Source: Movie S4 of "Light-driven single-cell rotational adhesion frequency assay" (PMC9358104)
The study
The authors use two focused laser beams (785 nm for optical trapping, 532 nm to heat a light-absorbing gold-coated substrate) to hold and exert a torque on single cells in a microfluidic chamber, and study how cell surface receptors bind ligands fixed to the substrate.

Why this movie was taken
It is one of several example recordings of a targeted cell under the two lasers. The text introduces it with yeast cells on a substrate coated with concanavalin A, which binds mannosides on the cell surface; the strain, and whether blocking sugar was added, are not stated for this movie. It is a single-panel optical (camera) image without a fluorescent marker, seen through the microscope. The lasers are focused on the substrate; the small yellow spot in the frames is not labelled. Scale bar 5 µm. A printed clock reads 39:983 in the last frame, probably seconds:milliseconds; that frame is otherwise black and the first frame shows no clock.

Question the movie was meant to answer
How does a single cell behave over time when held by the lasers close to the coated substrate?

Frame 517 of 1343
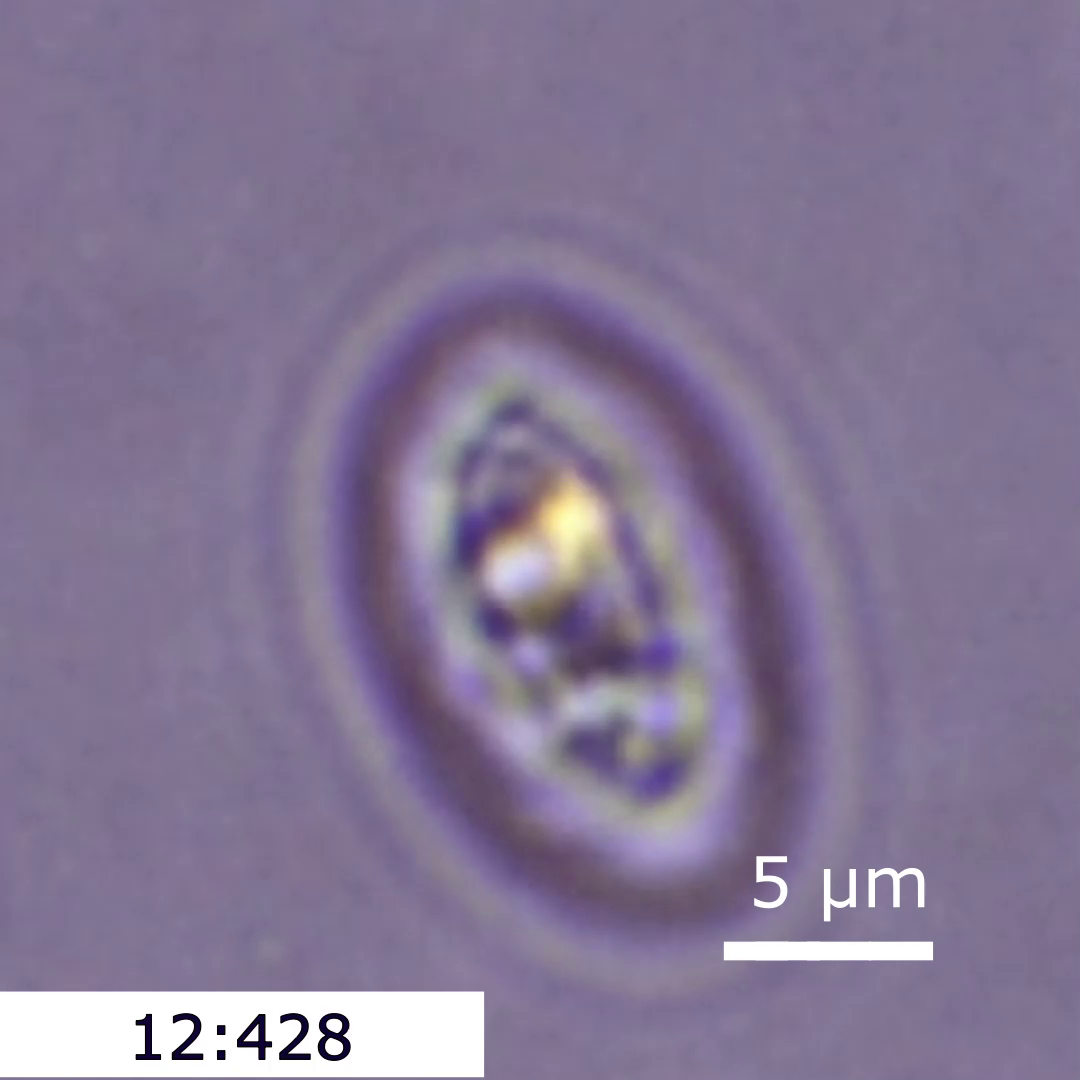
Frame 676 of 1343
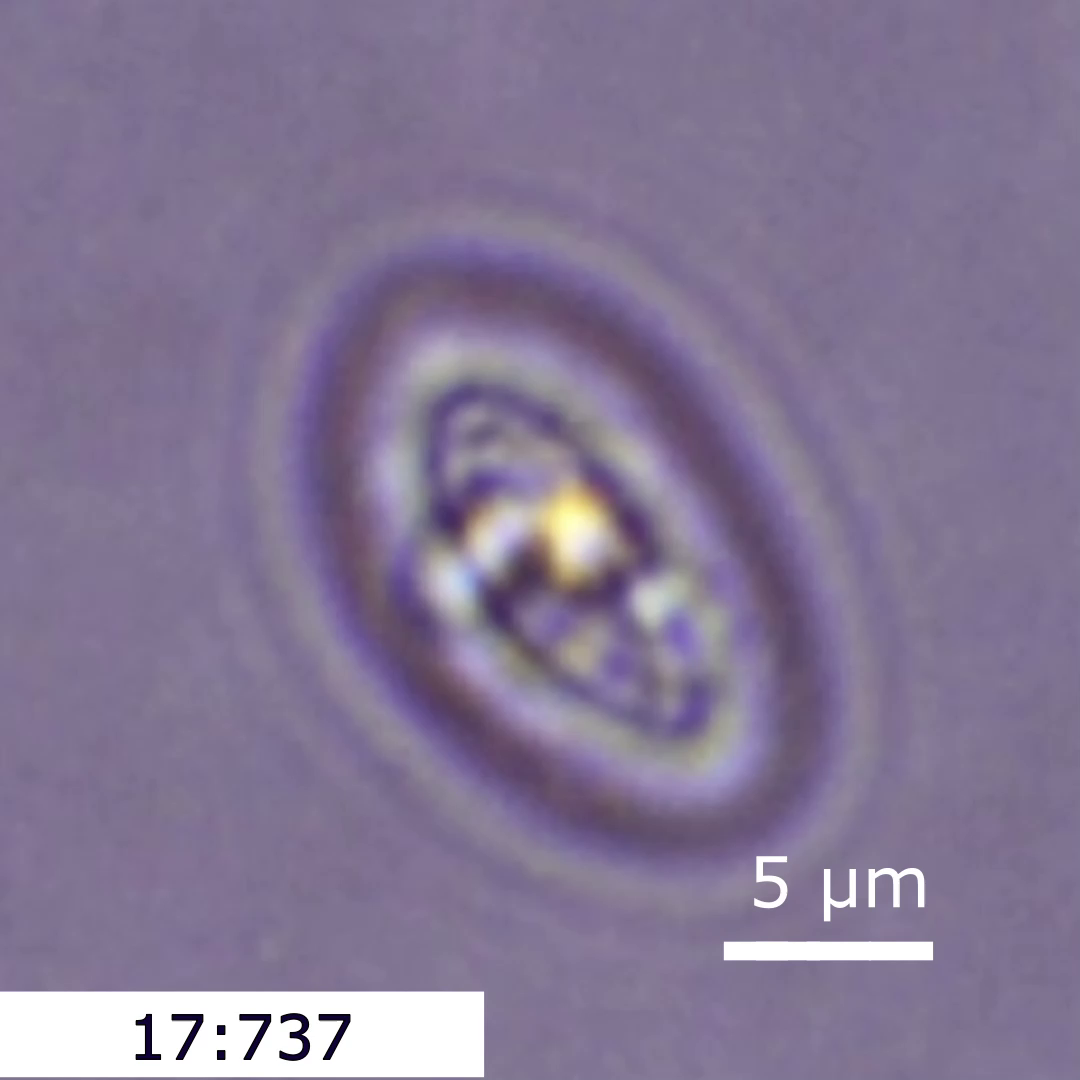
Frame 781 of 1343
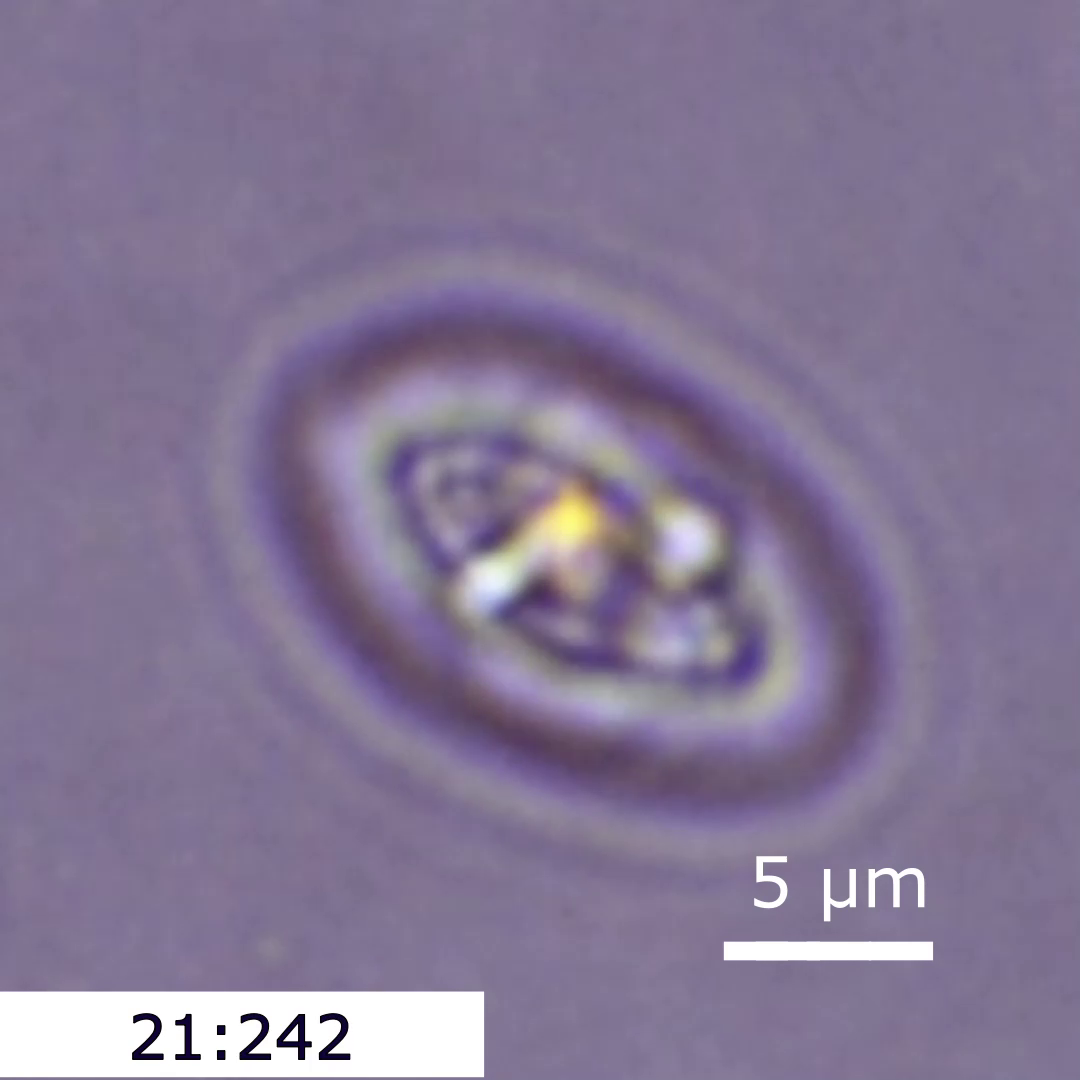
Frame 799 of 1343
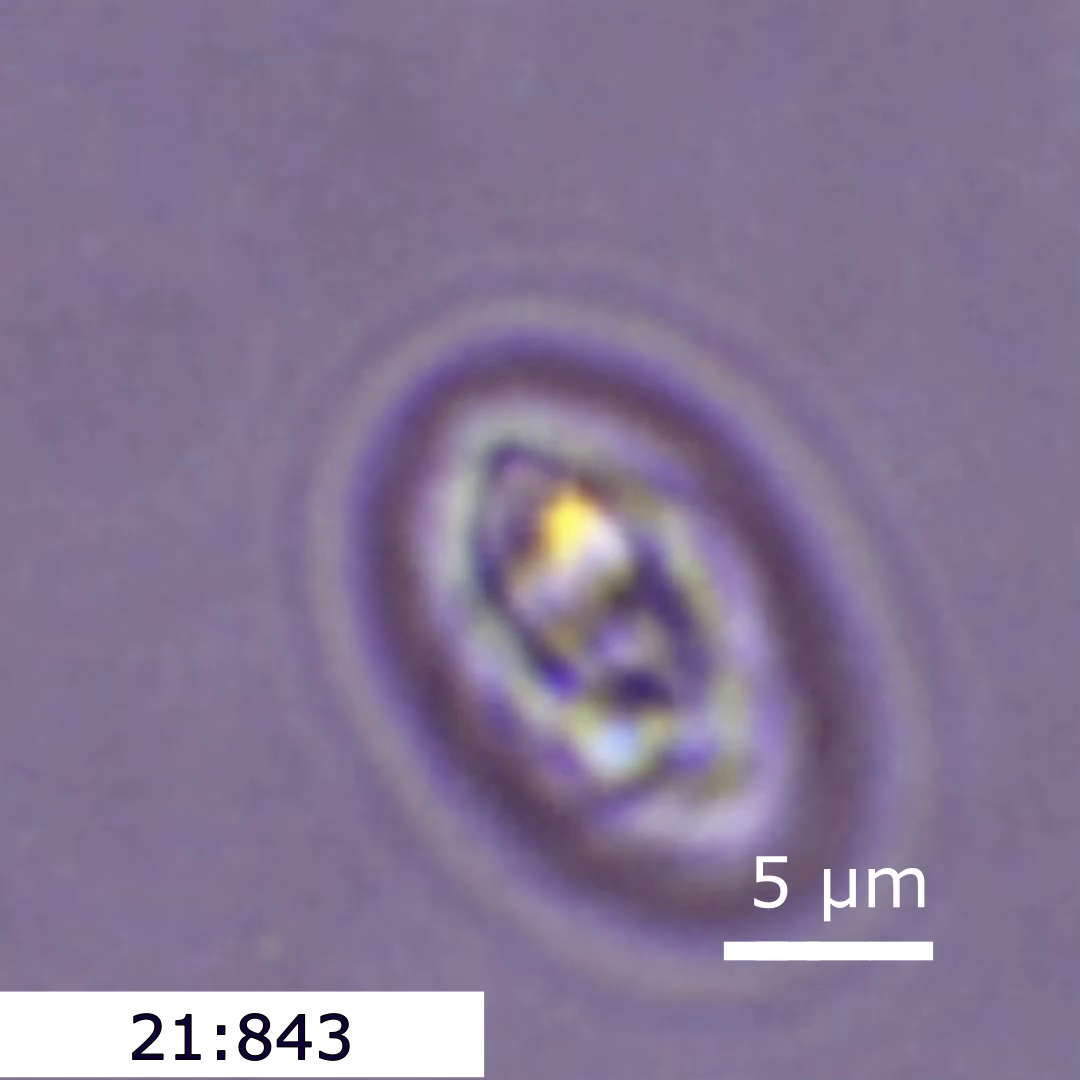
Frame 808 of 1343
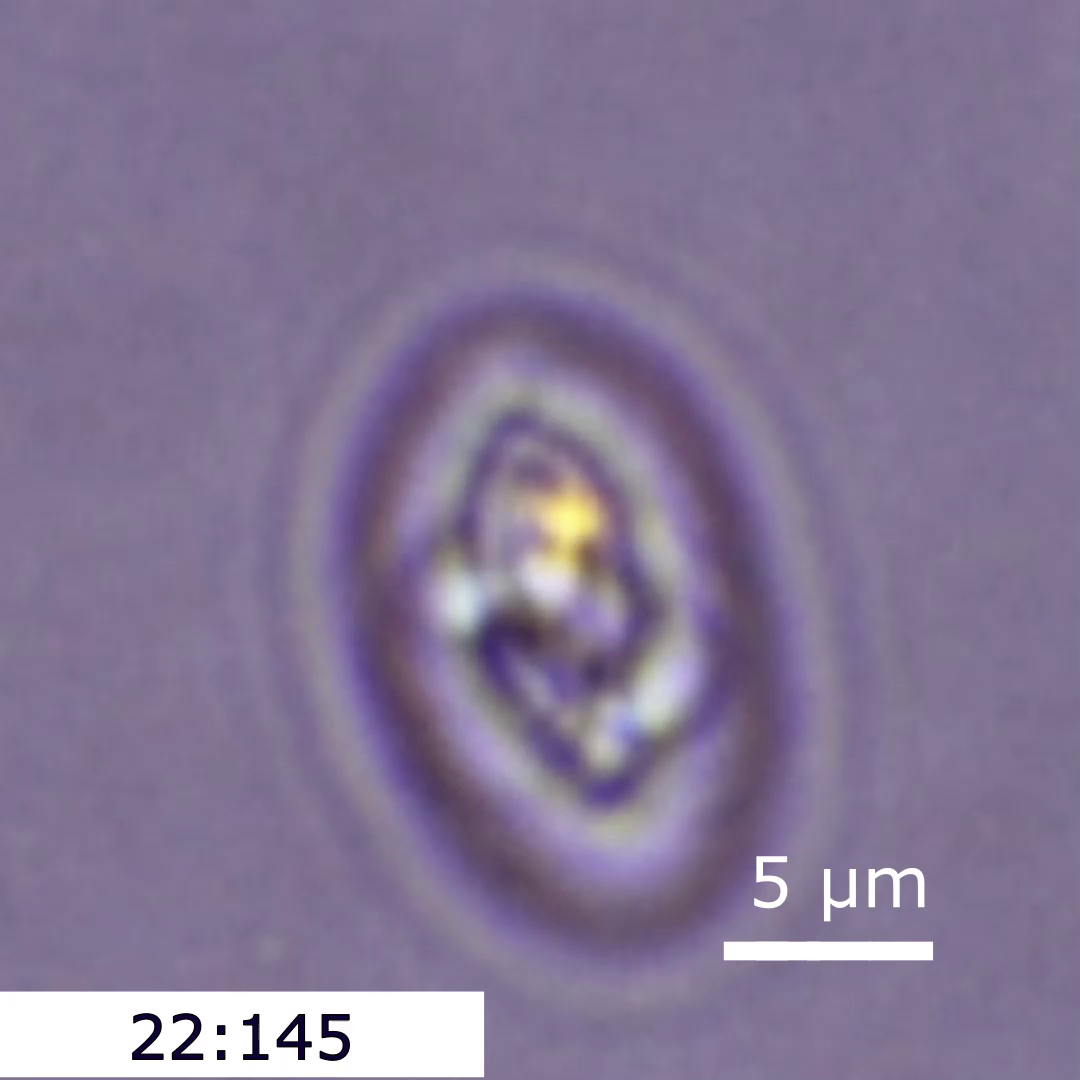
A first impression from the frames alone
Kicks may be gated by roll phase: slips tend to start when the single refractile body is on the spot's flank. Seen: paired bodies at one flank and a single body farther along act as a clock for the roll. Using the frames nearest each onset (781 before kick 2, 944 and 980 around kick 3, 1124 around kick 4, 1228 to 1276 around kick 5, 1324 to 1339 for the possible sixth), my rough phase estimates fall within about a third of a turn for kicks 2 to 5 and the possible sixth. In that window the single body is on or near the flank where the spot lies and the paired bodies cross from the opposite flank toward the spot. Kick 1 seems to start earlier in the turn. Kick 3 comes in two steps about one turn apart, and the spin hesitates about one turn before kick 4. Inference: uneven refractive index carried past the focus may modulate the trap once per turn, so a kick needs both a critical heading and a permissive roll phase. The notes discuss heading only.

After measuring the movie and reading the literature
Spinning trapped yeast lurches at one roll angle
In one yeast cell spun by lasers about once a second, four of five big lengthwise lurches of 2–3 µm pass the same mark at nearly the same point of the turn, so the side facing the laser may help set when it slips, but the cause is untested.

The cause could not be tested: body and shape turn together in this cell, and no other cell's kicks were timed. What follows is one cell and five large events.

A yeast cell held beside a laser spot rolls about its long axis roughly once a second. Tracking shows that it also swings in heading and, five times, lurches lengthwise by two to three micrometres before returning. The first reader suspected that the lurches begin at one roll position.

Roll phase was measured from the internal pattern with the spot masked, over 39 turns, and checked with templates that exclude the spot. Four of the five kicks cross a 20-pixel mark at phases 0.79 to 0.85. The first crosses at 0.57 and begins earlier still. All five give p about 0.02; allowing any four of five, p is 0.004 to 0.017. Kick 3 has two steps one turn apart. The claimed hesitation before kick 4 is absent, and the possible sixth begins off-phase.

Several results limit this. Of nine larger forward slips, eight lie in one third of the turn, but five of the nine are the kicks. Slips other than kicks are not significantly clustered alone (p about 0.09 to 0.13, by hand). One threshold loses significance. Returns are not clearly phased. At high heading only three of eight passages through the favoured phase kick, and some slips start at low heading.

Even quiet turns carry a small lengthwise creep, and projected length changes with roll. A simple account is that an uneven cell is pushed along its axis during each turn and some pushes run away. Long adhesion pauses are unlikely because average roll speed is kept, though a brief contact is not excluded. A bright body sits on the spot at the later onsets, but whether it pulls the cell is unknown. In Movie S1 another cell swings lengthwise at its roll period for about five turns; no formal test was possible, and S3 is weak.

The source paper presents this behaviour as continuous rotation without adhesion. Figs 2 and 3 were opened; supplementary Fig. S3, a trajectory, could not be. The nearest paper opened shows that traps grip best where refractive index is raised and slip when placed blindly. What remains new is the timing of slips to roll phase, in four of five kicks of one cell. Many cells, with and without inclusions, are needed.

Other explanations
The first two are alternative causes inside the best explanation and cannot be told apart here.
(1) Refractile bodies pulled by the 785 nm focus (about even with rival 2). For: a bright body is on the spot at onset and stays with it. Against: bodies and shape share one phase; overlap of a lensing body with a bright spot is easy to see; the S1 cell swings without an obvious comparable pair (judged by eye).
(2) Geometric wobble, the roll axis not being the body axis. For: projected length varies with roll and drops from about 338 to 321–332 px in kicks. Against: the tilt may be an effect of the force.
(3) Sticky patch on the ConA substrate (about 10%). Against: mean roll rate 0.98 turns/s in kicks, 0.96 in quiet; turns in kicks last 28–31 frames. For it, or at least unresolved: the slowest frame-to-frame rate within kicks is 0.54 turns/s and smoothed rate dips to about 0.77–0.84 just after kicks, though similar dips occur in other turns. A very short contact is not excluded.
(4) Chance plus post-hoc choice (about 25%). For: five events, threshold dependence, non-kick slips p about 0.09–0.13. Against: p=0.004–0.02 for the kicks even allowing any four of five.
(5) Tracking artefact (<3%): slips are plain in raw frames and the phase check holds with the spot excluded.
(6) The particle drifting past late in the movie (<3%): kicks 1–3 precede it.

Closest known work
Nearest opened: PMC8626468 (passages). Large specimens are gripped best where the refractive index is raised, and blind traps often slip off. Same: internal structure decides grip. Different: holographic multi-trap tweezers, no continuous roll and no timing of slips. Left as new: timing of lengthwise slips to roll phase, 4 of 5 kicks in one rolling yeast cell.
PMC9358104 (source, opened): same movie; off-centre trapping and continuous roll, no slip or phase analysis in what was read.
PMC13381599 (opened, passages): stable roll of yeast about its major axis by thermo-osmotic torque; no lengthwise slips in the passages read.
PMC7615027 (opened, passages): roll of a microparticle in a hydro-thermophoretic trap; angular velocity.
PMC10189788 (opened, passages): review of optothermal rotation; no slips in the passages read.
PMC7269642 and PMC5458125 (search abstracts only, not opened): rotation-translation coupling in vacuum; trapping by 3D index maps.

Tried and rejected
Rejected: hesitation before kick 4; a long adhesion pause (a brief one is not excluded); simple wobble plus threshold as the sole source of clustering (null R 0.16 or less for ramps of 60 px/turn and up); spot distorting the phase. Not supported: phased returns; independent clustering of slips other than kicks (p about 0.09–0.13, by hand); a strict heading gate.
Inconclusive: in S1 and S3 the fit of position to roll phase (0.62, 0.32) equals the largest of the circular shifts, which include zero shift; medians 0.37 and 0.15. No proper p-value was obtained. The S1 claim rests on equal periods in about 5 turns; S3 is weak.
Failed calls: 21 (statistics stopped; rerun as 25), 26 (no output; rerun as 30), 39 (supplement image not available).

